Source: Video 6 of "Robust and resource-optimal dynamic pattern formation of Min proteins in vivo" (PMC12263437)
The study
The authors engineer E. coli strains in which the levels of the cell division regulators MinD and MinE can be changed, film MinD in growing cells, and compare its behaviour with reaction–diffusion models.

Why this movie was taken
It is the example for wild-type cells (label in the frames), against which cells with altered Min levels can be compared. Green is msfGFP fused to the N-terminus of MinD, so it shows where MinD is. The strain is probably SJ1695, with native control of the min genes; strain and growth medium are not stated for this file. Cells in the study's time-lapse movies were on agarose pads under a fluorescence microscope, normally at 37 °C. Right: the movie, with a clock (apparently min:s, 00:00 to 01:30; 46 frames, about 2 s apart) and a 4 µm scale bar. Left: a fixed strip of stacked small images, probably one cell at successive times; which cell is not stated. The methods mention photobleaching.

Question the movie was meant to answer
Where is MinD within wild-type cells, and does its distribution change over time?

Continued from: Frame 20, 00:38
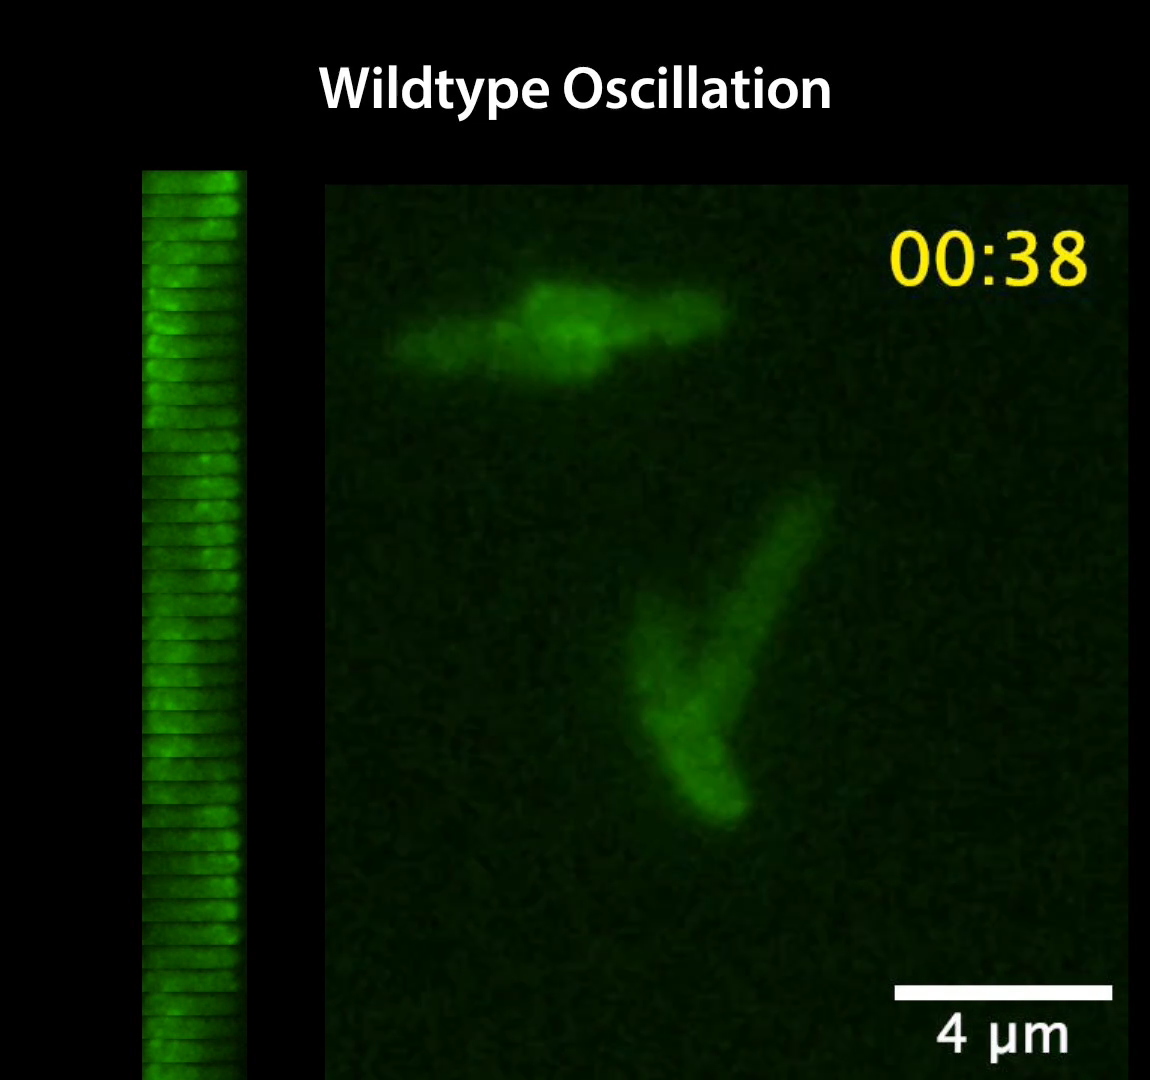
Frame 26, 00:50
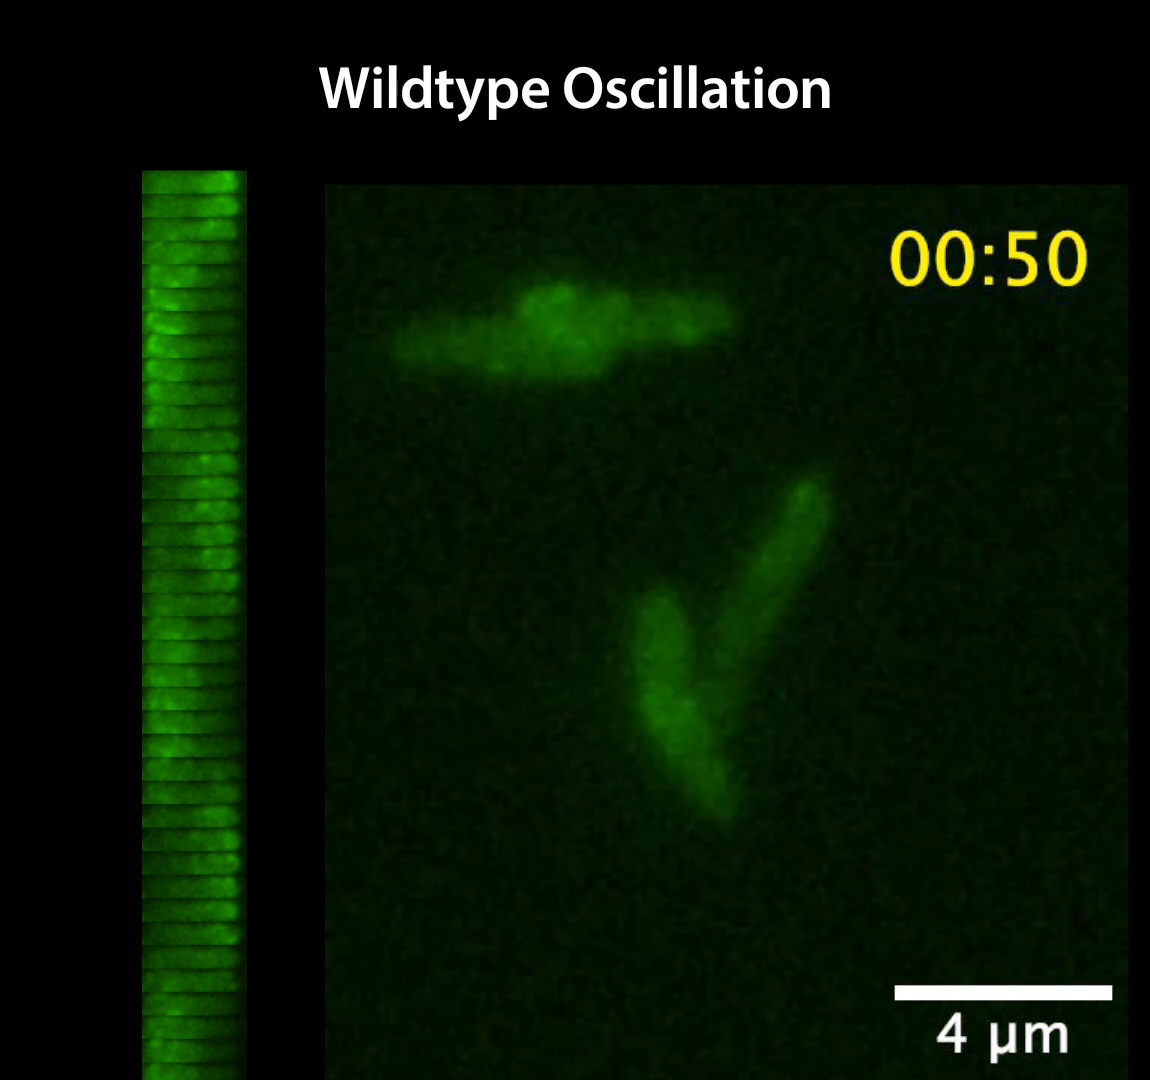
MinD has built a zone at the slender cell's free pole and condensed it there. Nearly even at 00:38, the signal gains on the free end by 00:42–00:44 as the junction half fades, then tightens into a small polar cap by 00:46–00:48. At 00:50 that cap has weakened, but the free end still holds most of the cell's signal, so release is only beginning. Shrinkage toward the pole before release fits MinE eroding the zone from its midcell side faster than MinD can rebind there.

The shorter cell holds MinD mainly in its far half until about 00:48, then within 2 s its free half brightens and its far pole fades. The staggered pair likewise keeps MinD at the inner ends through 00:48, and both outer ends are regaining it at 00:50. These three cells look much as they did near 00:18–00:20, strengthening the estimate of a period near 30 s. The long hold and abrupt transfer suggest a threshold-like release, probably sharpened by cooperative MinD binding and MinE accumulation.

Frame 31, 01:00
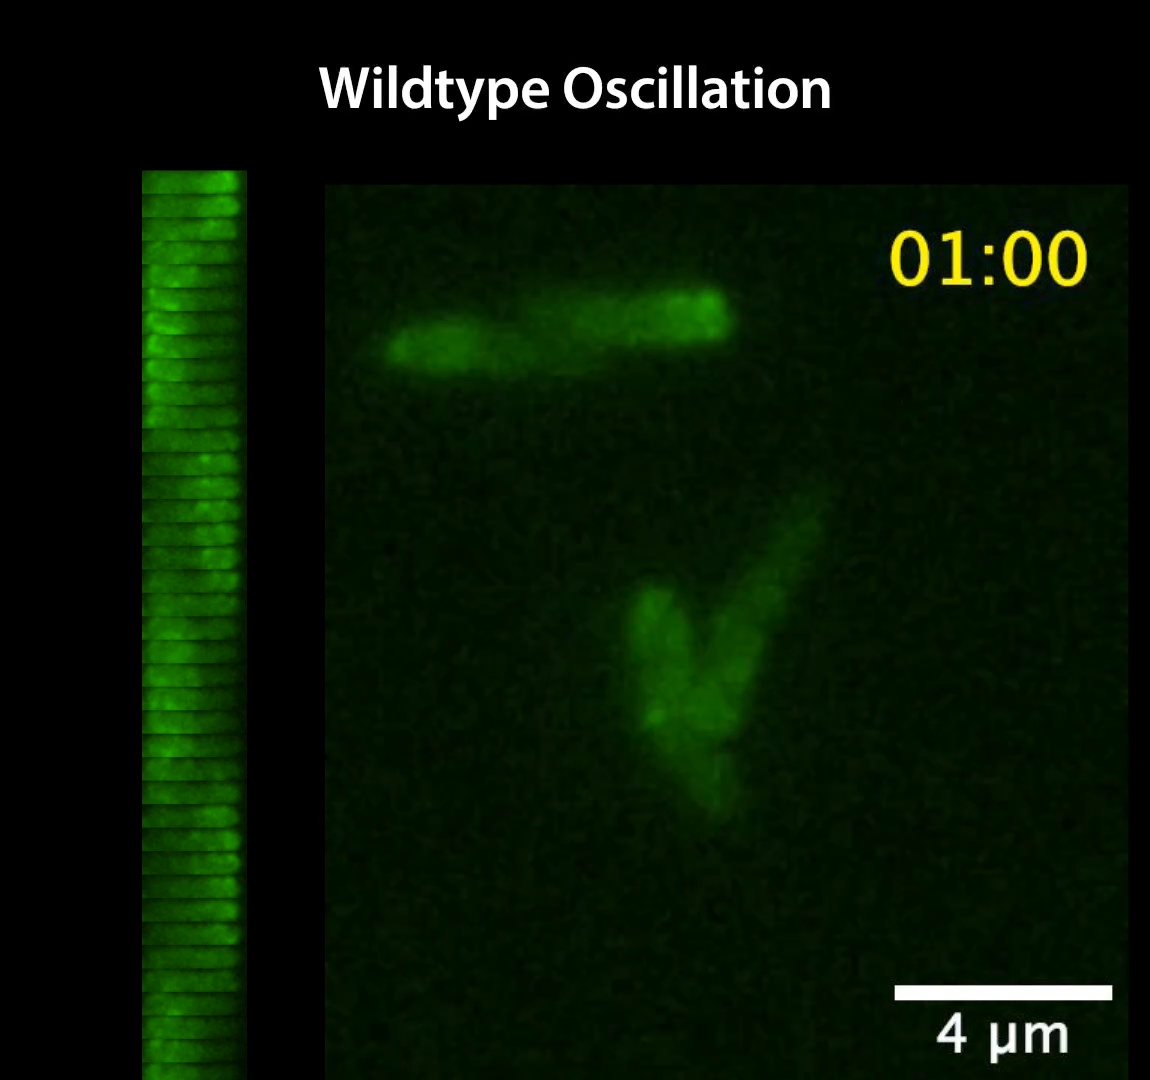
MinD has finished moving to the outer halves of both staggered cells, which switch within about 2 s of each other. In one, the signal spreads along the cell at 00:52 and the outer half brightens clearly by 00:54. Its neighbour is still nearly even then and has a distinct outer zone only by 00:56. In the previous outward move, around 00:18–00:24, that neighbour went first, so neither cell consistently leads. Each therefore probably runs its own MinD–MinE cycle, with no need for coupling. The inner ends stay dim through 01:00, as expected if MinE left there slows rebinding while MinD recruits more MinD at the outer poles.

In the slender cell, the free end stays enriched until about 00:52, fades by 00:54–00:56 as the junction half fills, and the bias seen at 00:00 and 00:32 returns, again about 30 s apart. The shorter cell holds MinD broadly across its free half, with a brighter patch at the free pole by 01:00, so this zone has only begun to concentrate toward the pole.

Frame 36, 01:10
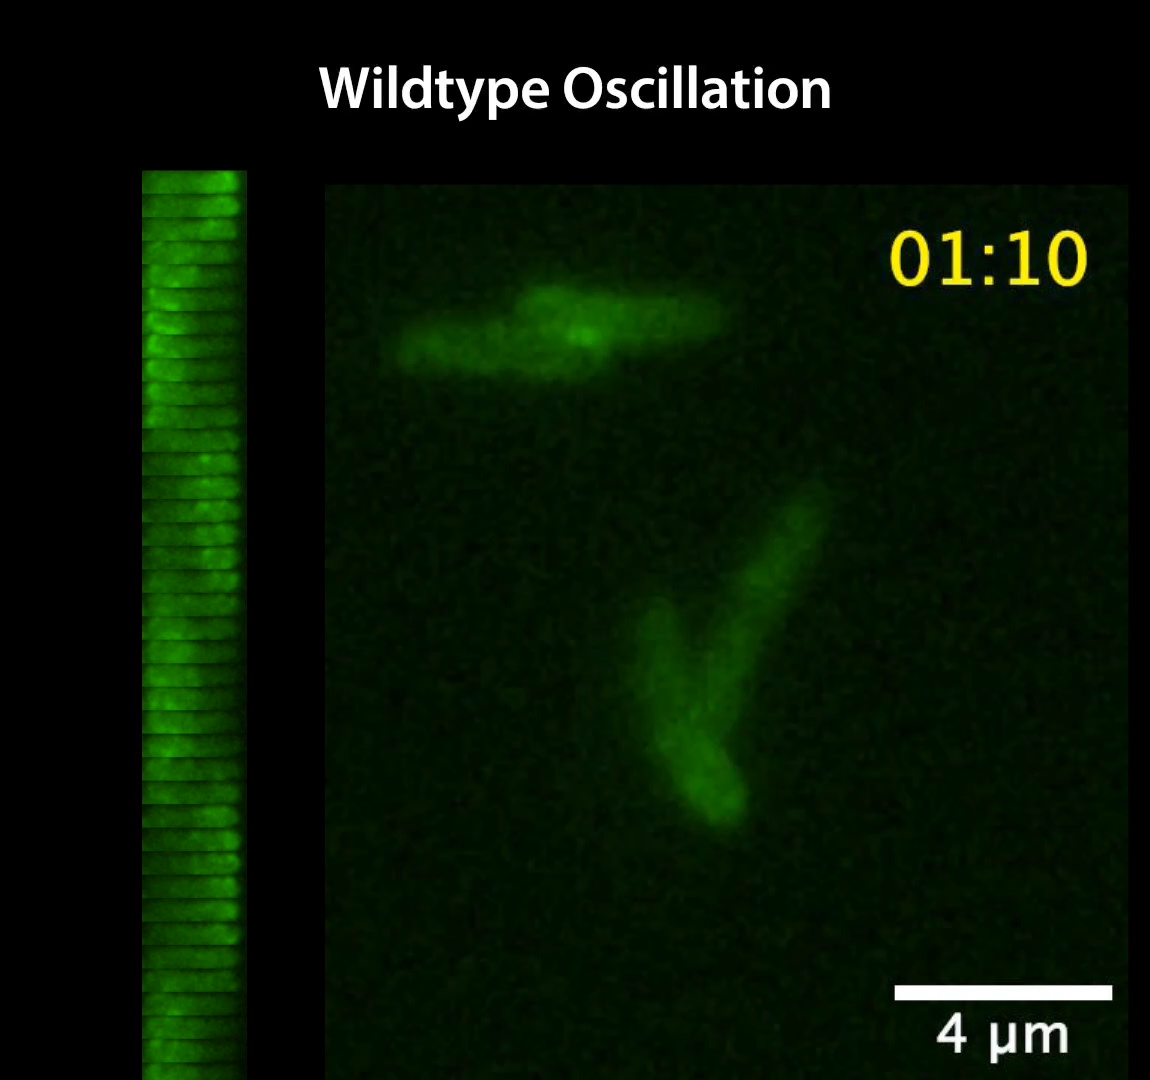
MinD is leaving the outer poles of both staggered cells for a third time. Their outer zones persist to 01:04 and MinD spreads along the cells by 01:06–01:08. By 01:10 one cell has most of its MinD in its inner half, while its neighbour is still nearly even along its length. The same inward move was centred near 00:34–00:36, so the period is about 30–36 s. The bright spot where the cells touch may be overlapping signal.

The shorter cell of the V-shaped group erodes its free-half zone to a small polar cap by 01:04, loses it by 01:06 and fills its far half by 01:10, as expected if MinE removes the last bound MinD before the far zone assembles. The slender cell stays junction-biased through 01:06–01:08 and has become nearly even by 01:10.

Signal has faded since the start, yet the rhythm continues. That fits bleaching of msfGFP, which hides MinD molecules without removing them from the MinD–MinE cycle.

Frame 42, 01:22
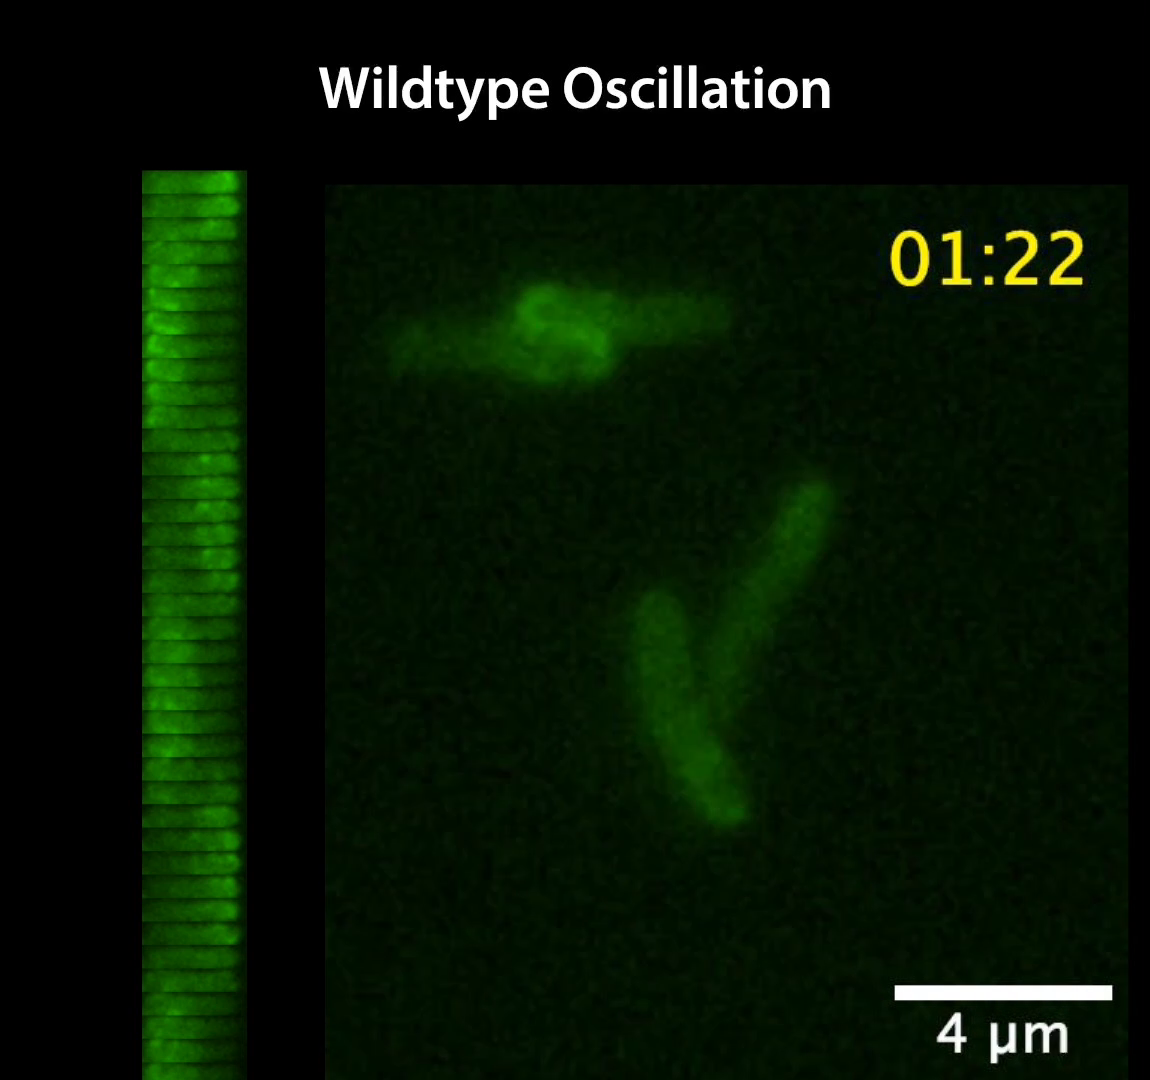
MinD has finished collecting at the inner ends of both staggered cells and is held there, with the inner zone of one contracting toward its pole. The contrast with the emptied outer halves becomes clear by about 01:12–01:14 and lasts about 10 s. By 01:22 each inner end shows a bright rim around a dimmer interior, the pattern expected of membrane-bound MinD seen edge-on, although contact between the cells may brighten the shared edge. Little spreads outward yet, so MinE has probably not yet pushed release past rebinding at these poles.

In the slender cell, MinD builds at the free end by 01:14–01:16, about 32 s after the same step at 00:42–00:44, and stays there through 01:22.

The shorter cell holds MinD in its far half through 01:20. At 01:22 its free half is regaining signal while the far pole is still bright, so MinD lies nearly evenly along the cell and the transfer is just under way. This is about 32–34 s after its switch at 00:48–00:50.

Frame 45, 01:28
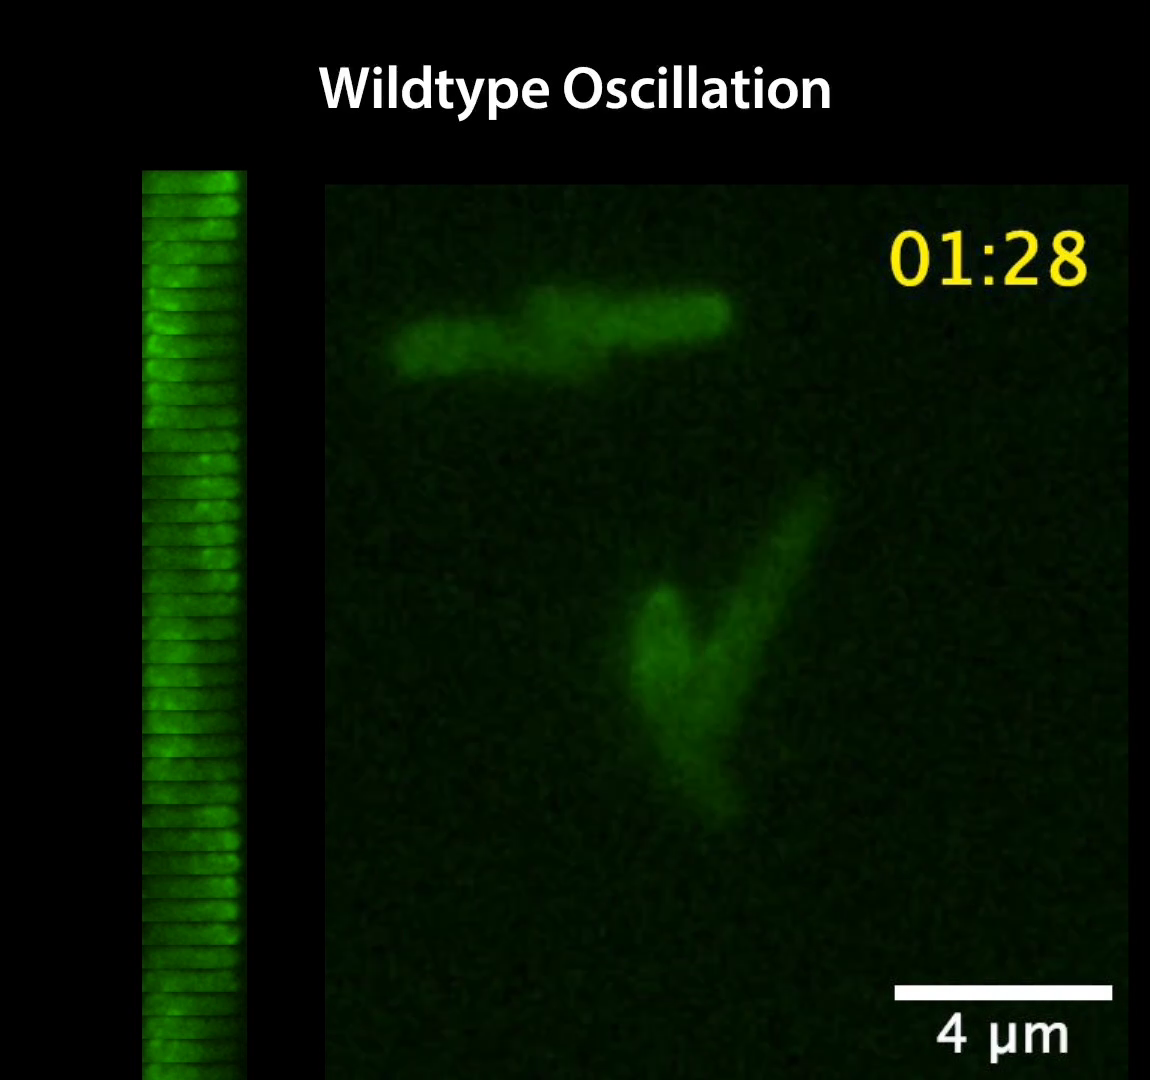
MinD has released from the inner ends of both staggered cells and is rebuilding at their outer ends, about 6 s after the transfer began and following a hold inside of roughly 10 s. In one cell the inner zone shrinks to a tight spot at the pole by 01:24 while its outer half is already brightening, and its outer pole is bright by 01:26. That fits MinE stripping the last membrane-bound MinD as released molecules rebind at the far end. Its neighbour loses its inner rim by 01:24 but forms an outer zone only by 01:28. Substantial signal still runs along both cells, so the transfer is not complete. The same step was centred near 00:51–00:53 and now near 01:26, so the period is about 33–34 s.

The slender cell holds MinD at its free end through 01:24, is losing it at 01:26, and at 01:28 has tipped toward the junction. The shorter cell's far pole empties by 01:26 while the free half fills.

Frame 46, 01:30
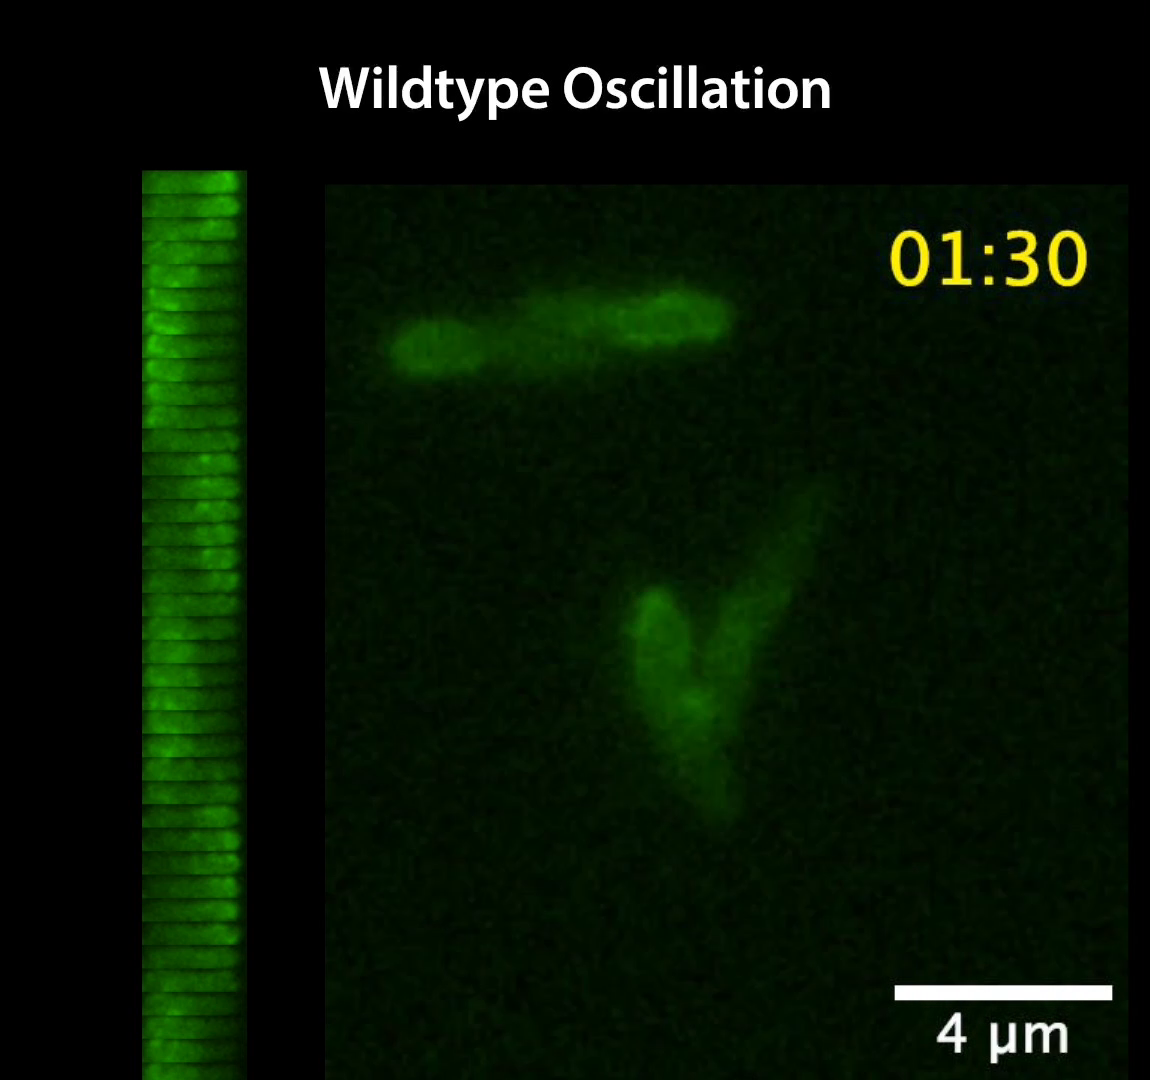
MinD has now concentrated on the outer halves of both staggered cells, completing the transfer. The inner halves have dimmed while the outer zones have gained edges slightly brighter than their interiors, as expected when cytosolic MinD rebinds the membrane and recruits more MinD. Similar zones stood there at about 00:56–01:00, consistent with a period of 32–34 s.

The slender cell's free end has faded further as its junction half gains MinD. The shorter cell holds MinD mainly in its free half; the bright spot between them may be overlap.

MinD in these wild-type cells therefore alternates between cell halves for nearly three cycles, without sustained polarity. The two poles rise and fall in opposition while the signal near midcell changes little, as in a standing oscillation. From other work, such alternation keeps average MinC inhibition lowest at midcell, more strongly as cells elongate (PMC11613459), though MinE, MinC and FtsZ are not shown here and overlap obscures the average profile in these cells.

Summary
MinD oscillates between the two halves of each cell, with a period of about 32–34 s (single cycles 30–37 s). From other work, MinD-ATP binds the inner membrane cooperatively, and MinE stimulates hydrolysis and releases it. The freed MinD reloads ATP while diffusing, then rebinds where MinE is scarce.

At the start one staggered cell was outer-biased while its neighbour was nearly even and already losing its outer signal; both held MinD at their inner ends by 00:12. They returned it outward around 00:18–00:24, moved it inward around 00:32–00:38, outward at 00:50–00:56, inward from about 01:06–01:14, and outward again by 01:30. In the V-shaped group, the slender cell filled its free end near 00:12, 00:46 and 01:16, and favoured its junction half in between. The shorter cell alternated between its far half (00:06, 00:40, 01:12) and free half (00:26–00:28, 00:58, 01:30).

A zone often shrank toward its pole before MinD spread and rebuilt opposite, probably as MinE eroded it. msfGFP faded, but alternation continued.

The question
The movie answers both parts clearly for these four cells. MinD is concentrated mainly in one half at a time, and that half alternates for nearly three cycles. The staggered pair shows it best: inner at 00:12, outer at 00:32, inner at 00:42, outer at 01:00, inner at 01:16, outer at 01:30. The strip repeats one of these two cells, so it adds no fifth case. In all four cells the poles vary in opposition while midcell changes little, the form of a standing oscillation. By contrast, the patches in the paper's Video 8 hold their places for a minute. Bright rims at 00:12 and 01:30 suggest membrane binding, but blur prevents separating membrane from cytosolic MinD. Overlap obscures the touching regions. Mechanism is not tested: MinE, MinC and FtsZ are unlabelled, and the average signal along these cells shows no clear midcell dip, which overlap and blur could hide.

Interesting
1. The staggered cells repeatedly switch in mirror image, both inward or both outward, within about 3 s. One leads the first three switches and the other the last three, which fits two independent cycles with slightly different periods. They may be sisters: other work describes a symmetric pattern near septum closure, with MinD alternating between both poles and midcell (PMC4446092), which would start daughters in mirror image. Chance is also possible. The pattern is clear, its cause uncertain. Tracking phase from division onward in sister and unrelated touching cells would test this.

2. MinD zones mostly dwell for about 9–13 s, then transfer within roughly 4–7 s. This could reflect MinE accumulating until release outpaces rebinding. I am fairly sure of the timing asymmetry, less of the cause. Faster two-colour imaging of MinD and MinE, with MinE levels varied, would test it.

3. The period hardly changes as fluorescence falls by about 40–50%, and cells of roughly 3.8–4.8 µm keep similar periods. Bleached MinD probably stays functional. In another study with natively expressed sfGFP-MinD, period also hardly depended on cell length, though its median was 46 s (PMC11613459). Confidence is moderate with four cells and 2 s sampling. Varying light dose, and measuring period against length and width in many isolated cells, would test both.

